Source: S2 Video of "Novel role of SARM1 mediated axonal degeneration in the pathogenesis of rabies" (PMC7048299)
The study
The authors infect primary mouse neurons from the central nervous system (cortex) and peripheral nervous system (dorsal root ganglia, DRG) with field isolates of lyssavirus that have had little laboratory adaptation, and examine how the neurons respond.

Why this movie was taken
It follows living peripheral neurons after infection, alongside the paper's fixed and stained samples. Primary DRG neurons from mouse embryos, grown in a glass-bottom dish, were infected with SHBRV, a lyssavirus from a silver-haired bat, at a multiplicity of infection of 1. The genotype is not stated in the caption; probably wildtype. Single grey panel of transmitted light (DIC) on a confocal microscope; there is no fluorescent marker, so virus is not visible directly. No uninfected control is shown. One image every 15 min; the printed clock runs from 0 to about 22 h 15 min. The caption gives 2 to 22 h post-infection, so it is unsure whether clock zero is the time of infection. Scale bar 25 µm.

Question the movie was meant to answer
What happens, if anything, to the cell bodies and neurites of DRG neurons over the first day after infection, and when?

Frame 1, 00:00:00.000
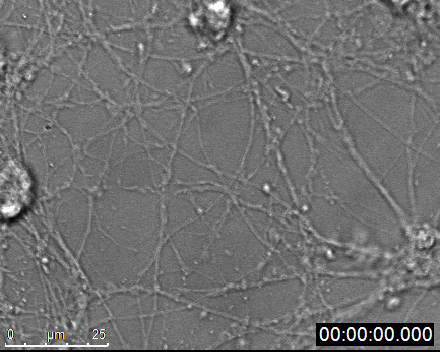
These are embryonic sensory neurons, with rounded somata at the edges of the view and a dense web of neurites between them. Cultured DRG neurons grow axons but essentially no dendrites, so nearly every process here is probably an axon. Some run singly as fine threads; others adhere to one another in thicker fascicles, like those fanning out below the left soma. Each axon depends on its microtubules: kinesins carry proteins and organelles out from the soma, and dynein carries cargo back. Mitochondria along the way supply ATP.

In other work, rabies-type viruses enter axons by endocytosis, ride dynein to the soma and replicate there. The experiment asks whether infection damages somata or axons, and which fails first. Nothing here shows which neurons are infected; at MOI 1, some may not be.

At clock zero the network looks largely healthy. Most axons are continuous and many are taut between crossings, and the left soma has a crisp, refractile border. Small varicosities already dot some axons, notably those descending from the upper soma, and a few rounded particles lie among them. These could be organelle-filled swellings, debris or early stress, so they set the baseline: virus-related injury would have to appear as new swelling, breaks or soma collapse.

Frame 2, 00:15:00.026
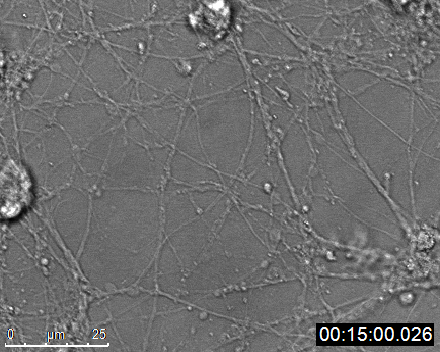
The axon network holds together over these 15 minutes, but a few axons now carry swellings. The main fascicles keep their routes and the upper and left somata keep their outlines. Beside the right-hand fascicle, two thin axons bear pale, smooth, rounded swellings about 2 µm across. They look like fluid-filled spheroids, where membrane bulges outward once the cytoskeleton beneath it loosens. In injured sympathetic axons, calcium-rich spheroids grow before the axon breaks up (PMC7508847), so these may be an early sign of stress. The opening frame is less sharp, so they could already have been there.

Beside the same fascicle, near the right-hand cell cluster, a short stalk ending in a rounded bulb also stands out. A fine side branch has probably retracted, its membrane and organelles gathering at the tip as its cytoskeleton shortened. A faint thread ran near there before, which fits recoil, but a growing branch or an attached fragment is also possible. Young axons prune and extend branches on this timescale without infection, so neither the bulb nor a few swellings indicates viral damage.

Varicosities along several axons look more distinct, but sharper focus can explain that, so this is not yet evidence of new beading.

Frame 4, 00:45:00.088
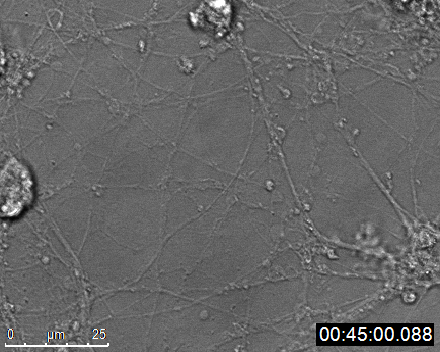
One fascicle is losing bulk and rounding up at its upper end while the somata keep their outlines. The upper stretch of the fascicle running to the right-hand cluster thins by 30 minutes, and by 45 it is nearly gone from view, with rounded bulbs where the surviving lower shaft now seems to begin. The junction above it has turned into a knot of rounded blebs, one of them ring-like and about 2.5 µm across, and the pale swellings on the neighbouring thin axons have enlarged.

This suggests axons losing their microtubule support, with membrane and stalled organelles rounding up. In axotomized DRG axons, SARM1 activity causes ATP loss, then mitochondrial stalling and calcium influx; the axons thin, swell and fragment (PMC8612704). Whether that operates here is a guess. Detachment and retraction could also contribute.

The stalked bulb noted at 15 minutes may have been an early part of this rather than ordinary pruning. Fine axons across the middle of the network also fade, but so many fade together that a focus shift probably explains most of it, and the same shift may exaggerate the fascicle's loss. Such early onset, with no uninfected control, leaves handling or imaging stress possible alongside infection.

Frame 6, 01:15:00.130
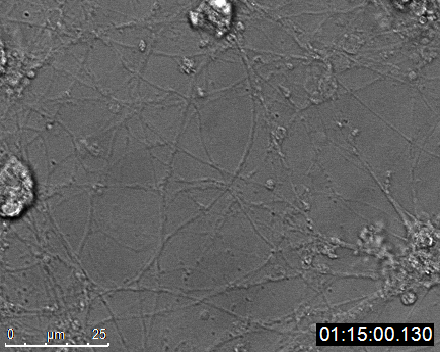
The damage is selective: one fascicle comes apart while many thin axons around it persist. The bundle from the upper soma toward the right-hand cluster is still a continuous shaft at 45 minutes, thins by an hour, and by 75 minutes is largely reduced to granules and short threads along its lower half. Beads stay near their old positions while the shaft between them is lost, as expected if axons fragment in place, probably as microtubules fail; unbundling could look similar. The right-hand bundle grows fainter too, with its bulbs still marking an apparent upper end, yet its stalked bulb remains, and the upper and left somata keep their outlines.

Several fine axons through the middle, faint or interrupted at 45 minutes, can be followed again, so they had been out of focus rather than lost. The focal plane is still settling, which may exaggerate the fading of thicker bundles. Whether infection drives the local breakdown remains open.

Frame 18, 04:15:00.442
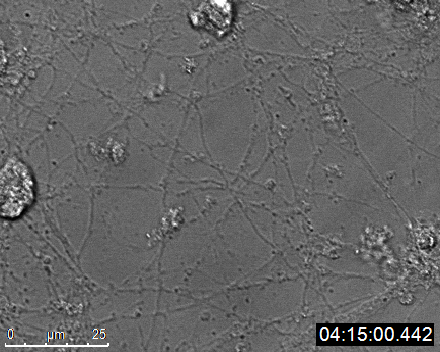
Axonal breakdown is spreading to axons that were smooth at 75 minutes. The arcing axon from the upper soma to the central crossing is a continuous shaft through 3 h, though small beads dot it from about 2 h. Its upper part turns lumpy by 3 h 15 and is broken near the soma by 3 h 30; by 4 h 15 only beads and short lengths remain. Hours of beading followed by a break within about 15 to 30 minutes fits organelles and membrane pooling where microtubule transport has failed, then the thin links giving way quickly. Neighbouring axons, including the short link beside the left soma, stay smooth, so injury differs from axon to axon.

The upper and left somata keep their outlines, but their granular interiors also keep almost the same pattern from 1 h 15 to 4 h 15. A living soma would normally reshuffle its organelles within minutes, so these two may already have little internal traffic, and an intact outline cannot be taken as health.

Granular clumps appear abruptly on the network and then stay, more like fragments of dying cells settling than local swellings.

From about 1 h 30 the right-hand fascicle can be followed again up to its junction as a fainter shaft, so it was thinned or out of plane rather than cut. Infection remains an unproven cause.

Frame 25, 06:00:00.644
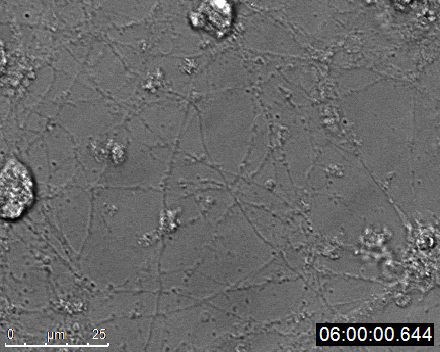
Axon loss continues, and it takes a second, abrupt form. The fine axon running outward from the junction above the right-hand fascicle is taut and continuous at 5 h and gone along almost its whole course at 5 h 15, without general beading first. Nearby axons keep their contrast, so defocus does not explain it. An axon under tension has probably snapped or peeled off and retracted, faster than 15-minute sampling can catch. The fascicle below the right cluster turns from smooth to granular, closer to the beading seen earlier, while the beaded axons right of the central crossing become more interrupted.

The link beside the left soma stays smooth, so damage is still selective among axons. The upper and left somata keep both their outlines and their nearly motionless granular interiors, which gives no sign of active cytoplasm.

The clump left of the upper soma, blurred at 4 h 15, is sharp by 4 h 30 and then stays put, and another appears beside the left soma's axons. This supports debris settling from the medium, so clump number should not be read as local axon injury.

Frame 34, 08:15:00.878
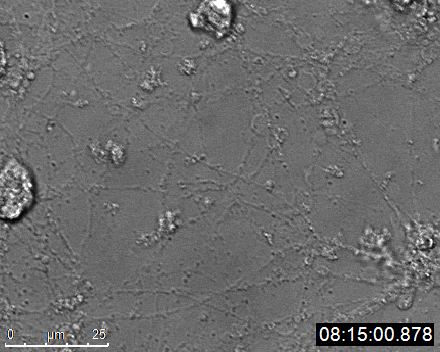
Axons that had stayed smooth are now lost, several of them abruptly. The curved axon from the upper junction and the diagonal leaving the central crossing line up as one path; both are smooth at 6 h 45, faint at 7 h and gone by 7 h 15, and a compact remnant appears beside the diagonal's path at 7 h. This was probably a single axon that snapped and recoiled, like the one lost near 5 h. The long axon descending from the upper junction past the central debris clump follows: it is still a shaft at 7 h 30, breaks up by 7 h 45 and has largely disappeared by 8 h 15.

The link beside the left soma, a spared axon until now, thins first in its lower half and leaves a faint upper stretch ending near a bead. The neighbouring strands turn lumpy, then break into short pieces. Such spread suggests that intact axons were at an earlier stage, not resistant. Where the arcing axon broke, a thin-rimmed ring about 5 µm across takes shape, probably a ballooned membrane that has lost its support or volume control.

A small focus change may exaggerate the final fading, but the horizontal axon near the left soma loses much less contrast. The upper and left somata keep their outlines, and infection remains an unproven cause.

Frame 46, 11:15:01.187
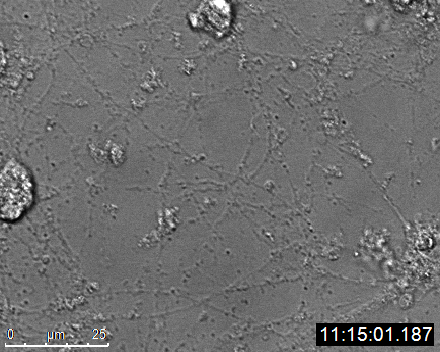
Axon loss has slowed into a mixed stage: remnants persist while weakened processes still give way. The horizontal axon near the left soma spans most of its course until about 10 h, but its soma-side stretch has been fading since about 8 h and can no longer be traced by 10 h 45, separating a distal piece from the bead at its soma-side end. That distal piece keeps its contrast, so one stretch is thinning or breaking, and defocus alone cannot explain it. The fragment of the nearby link stays in place and fades. Fragments held by adhesions but cut off from soma supply would probably behave this way, though breaks elsewhere are not visible.

The ring-like swelling opens into a hook, probably as its membrane collapses. The axon entering the right cluster remains straight and continuous, although a blurred clump arrives near its upper end around 9 h 15 and then sharpens and stays, consistent with settling debris.

Some fine axons in the upper left are clearer than at 8 h 15, so focus had hidden them, but the curved, diagonal and descending axons do not return, so their loss is real. The upper and left somata keep their outlines, although their interiors change little enough that this does not show they are alive, and the cause remains unproven.

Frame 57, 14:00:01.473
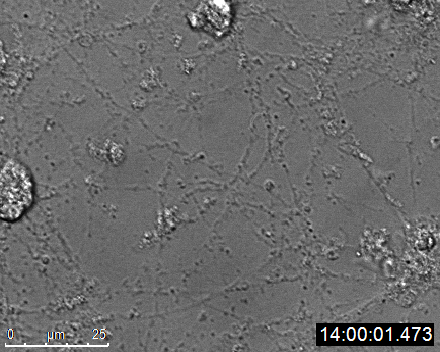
The last straight trunk into the right cluster is now swelling. It stays continuous and even to about 12 h, carries a small swelling just above the cluster from about 12 h 15, and by 14 h has a long swelling there, joined to the cluster by only a thin, faint stretch. Organelles and membrane are probably piling up where microtubule transport has stalled, the sequence seen earlier in the arcing axon. Material sliding along the shaft or settling debris could contribute. This axon was late to be affected rather than spared.

Elsewhere decay is slow: the hooked remnant and most beads hold their places, and the upper and left somata keep their outlines, though an intact outline does not prove a healthy soma.

A fine axon above the right cluster, hardly traceable at 11 h 15, is now a clear thread, a reminder that focus decides whether the thinnest axons are seen. The horizontal axon near the left soma shows a trace across its gap again, fainter than before 8 h although the neighbouring piece is almost as clear as it was then. That stretch has probably thinned to the limit of detection, and whether it is severed remains open.

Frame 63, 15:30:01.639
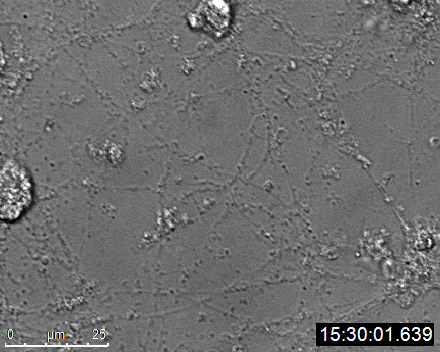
The trunk into the right cluster is redistributing its contents without breaking. Through 14 h 30 its last stretch is a faint thread below the long swelling. From about 14 h 45 that stretch thickens and brightens down to the cluster, while the swelling resolves into a few small beads, and the shaft can be followed throughout. Between 15 h and 15 h 30 the lower bead moves about 1 µm toward the cluster, so material is sliding along the shaft. That is far slower than motor-driven organelle transport in healthy axons, so tension or passive flow is more likely than working motors. A swelling can therefore disperse, at least in part, without the axon being cut.

The diagonal axon in the upper left becomes fainter and more granular, consistent with slow beading. However, the fine thread above the cluster also fades while a horizontal axon low in the network becomes easier to follow, so focus contributes. The hooked remnant persists, and the upper and left somata still keep their outlines.

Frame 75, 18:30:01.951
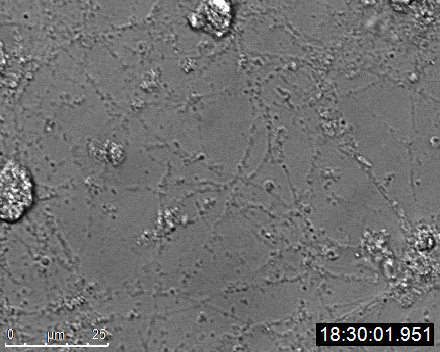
The trunk into the right cluster now loses its last stretch, so redistributing its contents did not stabilize the axon. That stretch is straight and narrow through 16 h 15, becomes uneven at 16 h 30, and by 16 h 45 has collapsed into pale, irregular loops against the cluster. A faint thread still joins the bead above to these loops until about 17 h 15; from 17 h 30 to 18 h 15 only a gap of about 1 µm is visible. Loss of tension along with failing microtubules would probably let the membrane buckle and pool, leaving a neck that gives way. At 18 h 30 the bulb on the trunk's end stretches toward the loops and nearly touches them, so a thread too thin to resolve may remain. The upper shaft is still traceable but lumpier.

The curved top of the hooked remnant can no longer be traced, leaving granular limbs. The low horizontal axon is more interrupted too, but a slight focus shift may contribute to both. The upper and left somata keep their outlines, so the visible breakage remains axonal, without showing that the somata are alive or that infection caused it.

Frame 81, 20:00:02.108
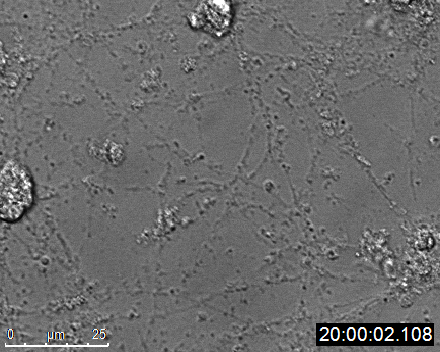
The trunk into the right cluster remains cut off from it, and its end is changing shape. The bulb that stretched toward the cluster at 18 h 30 has drawn back by 18 h 45, and the gap then persists, leaving the bulb on the trunk and pale loops on the cluster. Neighbouring debris stays sharp, so defocus alone is unlikely, although a thread too thin to resolve could remain. The bulb, about 2 µm across, turns from solid to a pale centre with a thin rim, as if membrane were ballooning or its contents were leaving.

The bulb hardly moves afterwards, so the trunk does not recoil far. Either its tension had already fallen or adhesions hold it to the dish. The shaft above becomes narrower and more even, so its contents are probably still shifting, which does not mean recovery.

Elsewhere the beaded remnants mostly keep their places, and the upper and left somata keep both their outlines and their unchanging granular interiors. No soma collapse is visible, but the cause and the state of the somata are unresolved.

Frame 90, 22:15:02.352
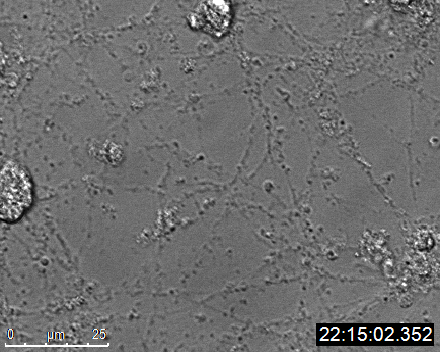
The axon network is now in a late, slow stage, where disconnected axons decay in place rather than new ones breaking. The trunk that lost its link to the right cluster keeps its gap and does not reconnect. Its shaft, fairly even at 20 h, turns lumpy by about 21 h and is a chain of small swellings by 22 h 15, with its end bulb paler and less distinct. The even shaft at 20 h was therefore only a brief phase. Membrane and organelles are probably pooling again as the remaining cytoskeleton fails, although the bulb's fading could partly be focus.

The central crossing and most beaded remnants hold their places, and some fine axons can still be followed, so loss is incomplete. The upper and left somata keep their outlines to the end, but the granules inside them now barely change from frame to frame, as in settled debris. They may be dead cells that have kept their shape. Over 22 h, this field shows axons beading, snapping and breaking from the first hours without visible soma collapse. That would fit an axon-autonomous self-destruction programme, but axons of already dying neurons would look the same, and without a control or viral marker the movie alone cannot attribute it to infection.

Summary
DRG neurons maintain long axons through microtubule transport from the soma and local ATP supply. At clock zero these axons formed a dense, mostly continuous network, with some varicosities already present. Pale swellings about 2 µm across were visible on thin axons by 15 min. By 1 h 15 one fascicle from the upper soma had fragmented, while many thin neighbours persisted. The arcing axon carried small beads from about 2 h and broke between 3 h 15 and 3 h 30. Other axons vanished without general beading first: a taut outward axon between 5 h and 5 h 15, and a curved axon with its apparent continuation between 6 h 45 and 7 h 15. By 8 h 15 many main axons were lost, although focus drift exaggerated some of it. Decay then slowed. The trunk into the right cluster swelled from about 12 h 15, partly evened out by 15 h 30, collapsed at its end by 16 h 45, and had apparently separated by about 17 h 30. By 22 h 15 rows of beads marked many former axons, and some fine axons remained. The upper and left somata kept their outlines, but their interiors hardly changed. Probably microtubules failed, organelles and membrane pooled into beads, and the thin links gave way, but the molecular pathway is not visible.

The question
Partly answered. Axons swell, bead, snap and break while the two clearest somata keep their outlines. Local loss is visible by 1 h 15, extensive by 8 h 15 and affects most thick axons by 22 h 15 (compare these frames with 0 h). Axons visibly break up and these somata do not collapse, but whether axons die first is not settled: the granules in both somata stay nearly fixed from about 1 h 15, so these cells may already have been dead or dying.

The movie does not show that infection is the cause. It has no uninfected control or viral marker, and the post-infection time at clock zero is uncertain. The companion movie of infected cortical neurons has no uninfected control either. The earliest breaks may precede much viral replication, so entry effects, prior stress, handling or light damage remain possible.

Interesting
1. Neighbouring axons fail hours apart and in two ways: some bead and then break, others vanish within one or two frames. Infection timing, energy reserve, tension or adhesion might differ. Confidence in the staggering is high, in any cause low. Label virus, NAD⁺ and calcium in single axons, image every few seconds to minutes, and include uninfected and SARM1-deficient controls.

2. The right trunk's swelling partly disperses between 14 h and 15 h 30, with one bead sliding about 1 µm, before its end collapses. Some swellings may be reversible, leaving a window for rescue, or contents may only be drifting. Confidence is moderate that material moved, low that the axon recovered. Track labelled mitochondria and microtubules, and add a SARM1 or calpain inhibitor during swelling.

3. Both somata look granular by about 1 h 15, and the pattern then changes only slowly; it is nearly identical at 14 h 45 and 22 h 15. Living cytoplasm should reshuffle within minutes, so this suggests early loss of soma activity, before or together with the axons. Confidence is moderate, since focus was changing at the start and no healthy soma is available for comparison. Test with membrane-potential and viability dyes, a viral reporter, focal stacks and an uninfected dish.

